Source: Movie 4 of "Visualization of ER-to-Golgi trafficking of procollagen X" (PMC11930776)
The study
The authors tag type X procollagen, a short-chain collagen, with a cysteine-free GFP (GFP-COL10A1), film it in living human cells, and test which cell components it needs to leave the endoplasmic reticulum (ER).

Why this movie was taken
It is part of a set comparing GFP-COL10A1 with other markers. HT-1080 human sarcoma cells transiently express GFP-COL10A1 (green) and mScarlet-RAB1B (red), a marker of the ER-Golgi intermediate compartment (ERGIC); overlap appears yellow. Ascorbic acid was added to induce procollagen transport, and the Golgi region was then photo-bleached with the laser; the two frames checked carry no label for that region. Single merged confocal view, 37 °C, one frame every 1.5 s; the printed clock runs from 0.0 to 13.5 s, with zero set when the authors identified a structure to follow. The caption says arrows mark that structure. Scale bar 2 µm.

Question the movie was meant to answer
Do structures containing GFP-COL10A1 also carry RAB1B, and what, if anything, do they do over time?

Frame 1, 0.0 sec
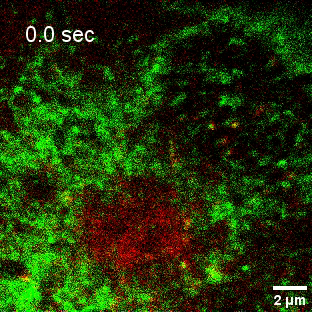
HT-1080 cells make GFP-COL10A1 in the endoplasmic reticulum (ER), where procollagen chains fold into trimers. Ascorbate supports the prolyl hydroxylation that stabilises the triple helix, so adding it lets cargo move out. From other work, much secretory cargo leaves at COPII-coated exit sites and passes through ERGIC membranes, where the GTPase RAB1B recruits tethers for delivery to the Golgi. Not every collagen follows suit: in this cell line only about 5% of procollagen IV carriers held RAB1B (PMC10511052). Bleaching the Golgi removes the glow of cargo already there, so that newly arriving carriers can be seen. The movie asks whether those carriers bear RAB1B, and whether they move, change shape or fuse.

At time zero, most procollagen still sits in the ER, as a patchy network through the cytoplasm. One area several micrometres wide is poor in GFP but holds diffuse mScarlet-RAB1B; this is probably the bleached Golgi region, though it is unlabelled. Away from the dense ER, a few puncta about half a micrometre across carry both markers, as does a faint, elongated structure roughly 1.5 µm long lying just outside the RAB1B-rich area. These are candidate ERGIC elements or carriers holding procollagen. More double-labelled spots border that area. A single noisy frame cannot show whether any of them is travelling, or separate true carriers from ER lying over RAB1B membranes.

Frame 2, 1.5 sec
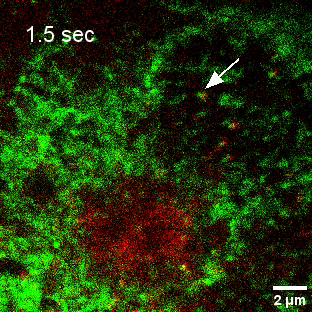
A carrier holding both procollagen X and RAB1B has probably made a fast run. The double-labelled punctum that lay beside a similar spot is gone from its place, and the structure the authors now mark, with the same two markers, sits about 1.9 µm away. If they are the same object, it averaged at least 1.2 µm/s, which fits motor transport along a microtubule better than diffusion. The step leads away from the presumed Golgi area, so delivery there is not yet shown; in other cells, ERGIC elements move both ways. With 1.5 s between frames, a different punctum entering focus remains possible.

The neighbouring spot has barely moved, so the whole cell did not drift. Procollagen lies slightly to one side of RAB1B in both spots, perhaps from channel misalignment rather than separate membrane domains. The faint elongated structure has gone from its place, so it has moved, collapsed or left focus.

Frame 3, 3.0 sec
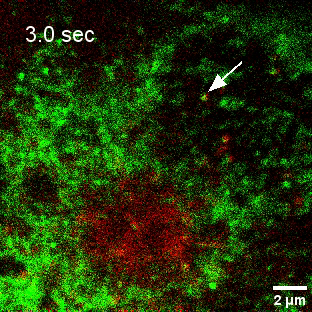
The marked carrier has stopped, or nearly so: it shifted less than 0.2 µm in 1.5 s and still carries both procollagen X and RAB1B. If it made the earlier fast run, its motion is stop-and-go, as expected when motors detach, stall or pull against one another, or when a carrier tethers briefly to nearby ER. The same stillness would also fit a resident ERGIC element that had simply come into focus, so the run remains unproven.

A second, unmarked candidate carrier has appeared: a thin tubule nearly 2 µm long, holding RAB1B and a weaker procollagen signal, points end-on at the presumed Golgi area from the side away from the marked carrier. Motor pulling can draw ERGIC membrane into such tubules, but one frame cannot show which way it is going or whether it touches the Golgi membranes.

The neighbour that seemed steady has left its place. A double-labelled spot lies about 0.9 µm closer to the presumed Golgi. The neighbour may have moved there, but a spot already close by could have shifted about 0.3 µm instead, so fusion cannot be claimed. Compact procollagen spots without obvious RAB1B could be ER in cross-section or RAB1B-poor carriers.

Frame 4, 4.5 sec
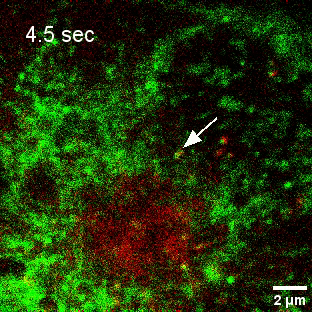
The marked carrier has probably left its pause and made a fast run toward the presumed Golgi area, carrying procollagen X and RAB1B together. Its former place is empty, and the marked punctum now lies about 3.7 µm away, within roughly 2 µm of the RAB1B-rich membranes. If it is the same object, it averaged about 2.5 µm/s, far too fast for diffusion of a carrier this size. Dynein pulling it along a microtubule toward the cell centre is the likely cause, though neither is labelled. The nearby RAB1B-bearing cluster stayed almost in place, so cell drift cannot explain the step. The link is not certain, however: the punctum sits within about half a micrometre of where the faint elongated structure lay at time zero, so that structure returning to focus would look similar. Arrival or fusion is not yet shown.

The double-labelled tubule on the other side has shortened to about 1.2 µm, its procollagen now gathered at the end nearer the Golgi area. It may be sliding or retracting inward, though tilt out of focus could also shorten it.

A compact procollagen spot without obvious RAB1B, farther round that side, may also have moved about 1 µm, which would suggest that some mobile cargo structures carry little RAB1B.

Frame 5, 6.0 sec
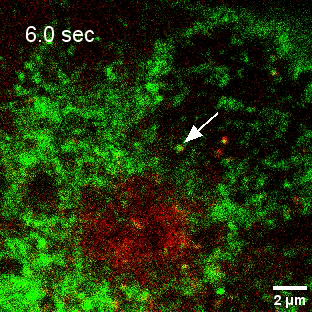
The marked carrier has slowed sharply after its apparent run and has not been delivered. It moved only about 0.4 µm in 1.5 s, slightly back from the presumed Golgi area, and still sits outside the RAB1B-rich membranes. The nearby RAB1B-bearing pair stayed in place, so this small step is not cell drift. A motor stall, a brief reversal or thermal wandering while loosely tethered could each produce it. A second slow phase would fit stop-and-go transport, if this is the carrier seen before the run. Procollagen X and RAB1B remain together, so it shows no sign of shedding its ERGIC marker.

The double-labelled tubule has dwindled to a short, fainter spot beside the Golgi area, less than a micrometre from a double-labelled patch at that area's edge. Shrinkage toward the Golgi over two steps favours inward movement or retraction, but contact is not shown.

The compact procollagen spot lacking obvious RAB1B probably moved another 0.9 µm, skirting the Golgi area rather than approaching it. A second step makes a mobile, RAB1B-poor carrier more likely than ER in cross-section, but its identity is unproven.

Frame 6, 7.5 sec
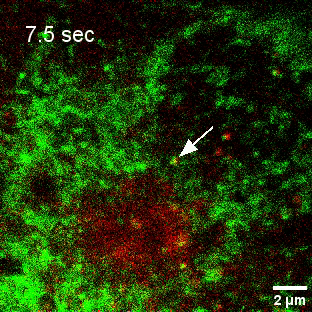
The marked carrier is moving toward the presumed Golgi area again, now more slowly. It covered about 0.8 µm, averaging 0.5 µm/s, and lies roughly 1 µm from the nearest RAB1B-rich membranes. The other member of the nearby RAB1B-bearing pair hardly moved, so cell drift is not the cause. Dynein pulling in short bouts is a likely explanation, but one step at this speed could include some diffusion. The previous slight backward step therefore looks like a pause or wobble rather than a lasting reversal.

The carrier still holds procollagen X and RAB1B, and has not been delivered. Procollagen lies to the same side of RAB1B in this carrier and two other spots, which favours channel misalignment over separate membrane domains.

Meanwhile, a second delivery may have happened on another side. The shrinking double-labelled tubule is gone, and the patch less than a micrometre away, inside the Golgi area's edge, has brightened in both markers, with about twice its previous procollagen. The tubule probably docked or merged there, though it may have left focus while the patch brightened independently. The RAB1B-poor procollagen spot has vanished from its place, so its path can no longer be followed.

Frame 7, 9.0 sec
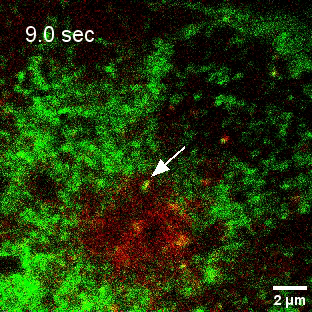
The marked carrier has made another fast run and reached the edge of the presumed Golgi area, still holding procollagen X and RAB1B. It covered about 2.2 µm, averaging 1.5 µm/s, about three times its previous pace, while the RAB1B-bearing spot that served as a reference shifted only about 0.2 µm. A renewed bout of dynein-driven transport along a microtubule is the likely cause, and this inward run supports directed, stop-and-go delivery over random wandering.

The carrier is now slightly elongated, roughly along its path, perhaps stretched by motor pull against drag, though motion during the scan could do the same. It remains a distinct punctum over diffuse RAB1B signal, so it may be touching or tethering to Golgi-area membranes, or only passing above or below them; fusion is not shown.

The edge patch that brightened as the tubule disappeared has stayed bright in both markers, so its gain was not single-frame noise and delivery by the tubule remains plausible. The reference spot's partner, which held RAB1B but little procollagen, has left its place; a similar spot lies about 1.9 µm nearer the Golgi area, so RAB1B membranes carrying little of this cargo may travel inward too.

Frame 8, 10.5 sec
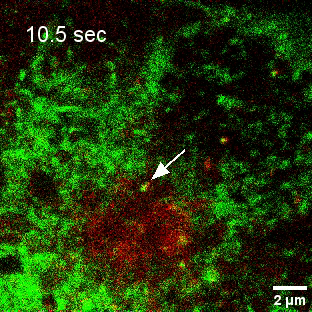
The marked carrier has stopped at the edge of the presumed Golgi area, still holding procollagen X and RAB1B. After its 2.2 µm run it shifted only about 0.2 µm, little more than the RAB1B-bearing reference spot. It may be tethered to Golgi-area membranes, since RAB1 recruits tethering factors in other work, or its motor may simply have paused, as it apparently did farther out. The carrier is still slightly elongated although it is no longer running, so its shape is not good evidence for motor pull. It remains a separate punctum, so docking is possible and fusion is not shown.

Between the reference spot and the Golgi area, the RAB1B spot with little procollagen has gone from its place, and a short RAB1B streak lies about 1 µm farther out. If they are the same element, it has turned back, as bidirectional ERGIC traffic would; it may carry other cargo or recycling membrane, but its identity is uncertain.

Within the Golgi area, the more central double-labelled patch has faded, so its brightness is weak evidence of delivery, while the edge patch where the tubule disappeared persists. Nearby ER elements changed shape slightly, consistent with ordinary ER remodelling or focus.

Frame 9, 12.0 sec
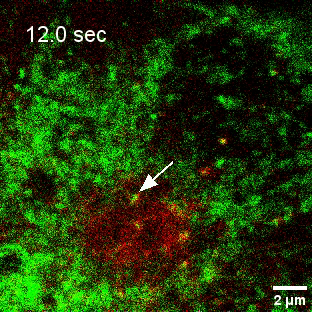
The marked carrier has left its pause and moved about 0.8 µm farther into the edge of the presumed Golgi area, still holding procollagen X and RAB1B. The RAB1B-bearing reference spot shifted by less than 0.1 µm, so this is the carrier's own motion. At about 0.6 µm/s, it resembles the slower inward step seen earlier and probably reflects another short bout of dynein pulling, though a loosely tethered carrier could also wander some of this distance. The stop at 10.5 s was therefore a pause or a brief contact, not final docking. The carrier looks fainter but remains a distinct punctum, so neither fusion nor cargo release is shown; focus or noise could explain the dimming.

The RAB1B streak with little procollagen shifted roughly 0.4 µm and changed orientation, as a mobile or flexible ERGIC element would. The central double-labelled patch is visible again, so its earlier fading did not mark a lasting loss of cargo.

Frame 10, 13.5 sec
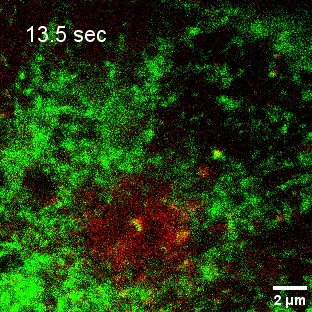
The marked carrier has probably reached a Golgi-area membrane holding procollagen X and RAB1B, and joined or docked with it. Its former place is empty, while the central double-labelled patch, about 1.5 µm deeper, has become brighter and grown into a curved structure roughly 0.8 µm long. The patch itself stayed almost in place, as expected if the carrier covered the gap, at about 1 µm/s, and added its cargo and membrane. The amounts fit: the patch gained procollagen signal equal to roughly three quarters of what the carrier held, well beyond its earlier flicker, while its RAB1B gain is less certain against the RAB1B-rich surroundings. In other work, RAB1 effectors tether arriving carriers before SNAREs fuse them. Still, the merger fell between frames: two touching membranes would look the same, and the carrier could have left focus while this patch brightened by other means. Both markers remain, so RAB1B is not yet visibly lost.

The reference spot has now moved about 0.8 µm toward the Golgi area and looks richer in procollagen, while a nearby compact procollagen spot is gone; they may have met or merely overlapped. The RAB1B streak barely shifted, so drift is not the cause.

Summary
HT-1080 cells fold procollagen X in the ER. Much secretory cargo then passes through RAB1B-bearing ERGIC membranes to the Golgi, though most procollagen IV carriers in this cell line lacked RAB1B (PMC10511052). Through all 13.5 s, most procollagen X stayed in the ER network, while discrete structures carried both procollagen and RAB1B. One punctum probably ran outward between 0 and 1.5 s, though its identity across that gap is uncertain, and paused until 3.0 s. It then probably ran about 3.7 µm toward the presumed Golgi by 4.5 s, slowed by 6.0 s, advanced again, and reached that area's edge at 9.0 s. It paused at 10.5 s and moved inward at 12.0 s. By 13.5 s it had gone from its place, and a double-labelled patch about 1.5 µm deeper had grown brighter and curved, gaining roughly three quarters of the carrier's procollagen signal, consistent with docking or fusion. An unmarked, double-labelled tubule appeared beside the Golgi area at 3.0 s, shortened toward it through 6.0 s and was gone at 7.5 s, when a nearby edge patch brightened. Dynein on microtubules, needed for such traffic in other cells (PMC4021352), probably drove the carrier, but neither was labelled.

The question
The movie answers partly. It clearly shows that some procollagen X structures carry RAB1B: the marked punctum holds both markers in every frame from 1.5 to 12.0 s, and others do too. Its movement toward the RAB1B-rich area is well supported, most directly from 6.0 to 12.0 s; linking it across 3.0–4.5 s relies on a large jump to a place near which another double-labelled structure lay at time zero. Delivery is supported at 13.5 s by the matching procollagen gain but not proven, because the merger fell between frames, the patch existed beforehand, and the Golgi is unlabelled. In the companion movie with a labelled Golgi, a procollagen carrier likewise waited at the Golgi border for about 3 s and then faded. One cell and few carriers cannot show how common this is, or whether RAB1B is required.

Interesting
The tubule suggests that procollagen X may arrive in more than one carrier shape; another companion movie follows a tubule with both markers toward the Golgi. Confidence is moderate for the inward shortening, low for fusion. Faster volumetric imaging with GM130, measuring cargo gain across many arrivals of each shape, would test it.

Double-labelled structures differ in mobility. One distant punctum stayed within about 0.3 µm from 3.0 to 13.5 s while the marked carrier crossed micrometres. It may be an ERGIC element held at an ER exit site; I am confident of the stillness, not the identity. Labelling SEC31A and microtubules, then inhibiting dynein, would test this.

Some structures held mainly one marker: a compact procollagen spot with little RAB1B probably moved between 3.0 and 6.0 s, and a RAB1B element held little procollagen. The first might be a carrier that lost RAB1B or never recruited it, as many procollagen IV carriers do not; the second, membrane with other cargo or recycling. Confidence is low to moderate. Photoactivated procollagen with KDEL-receptor and ER labels would help distinguish these.

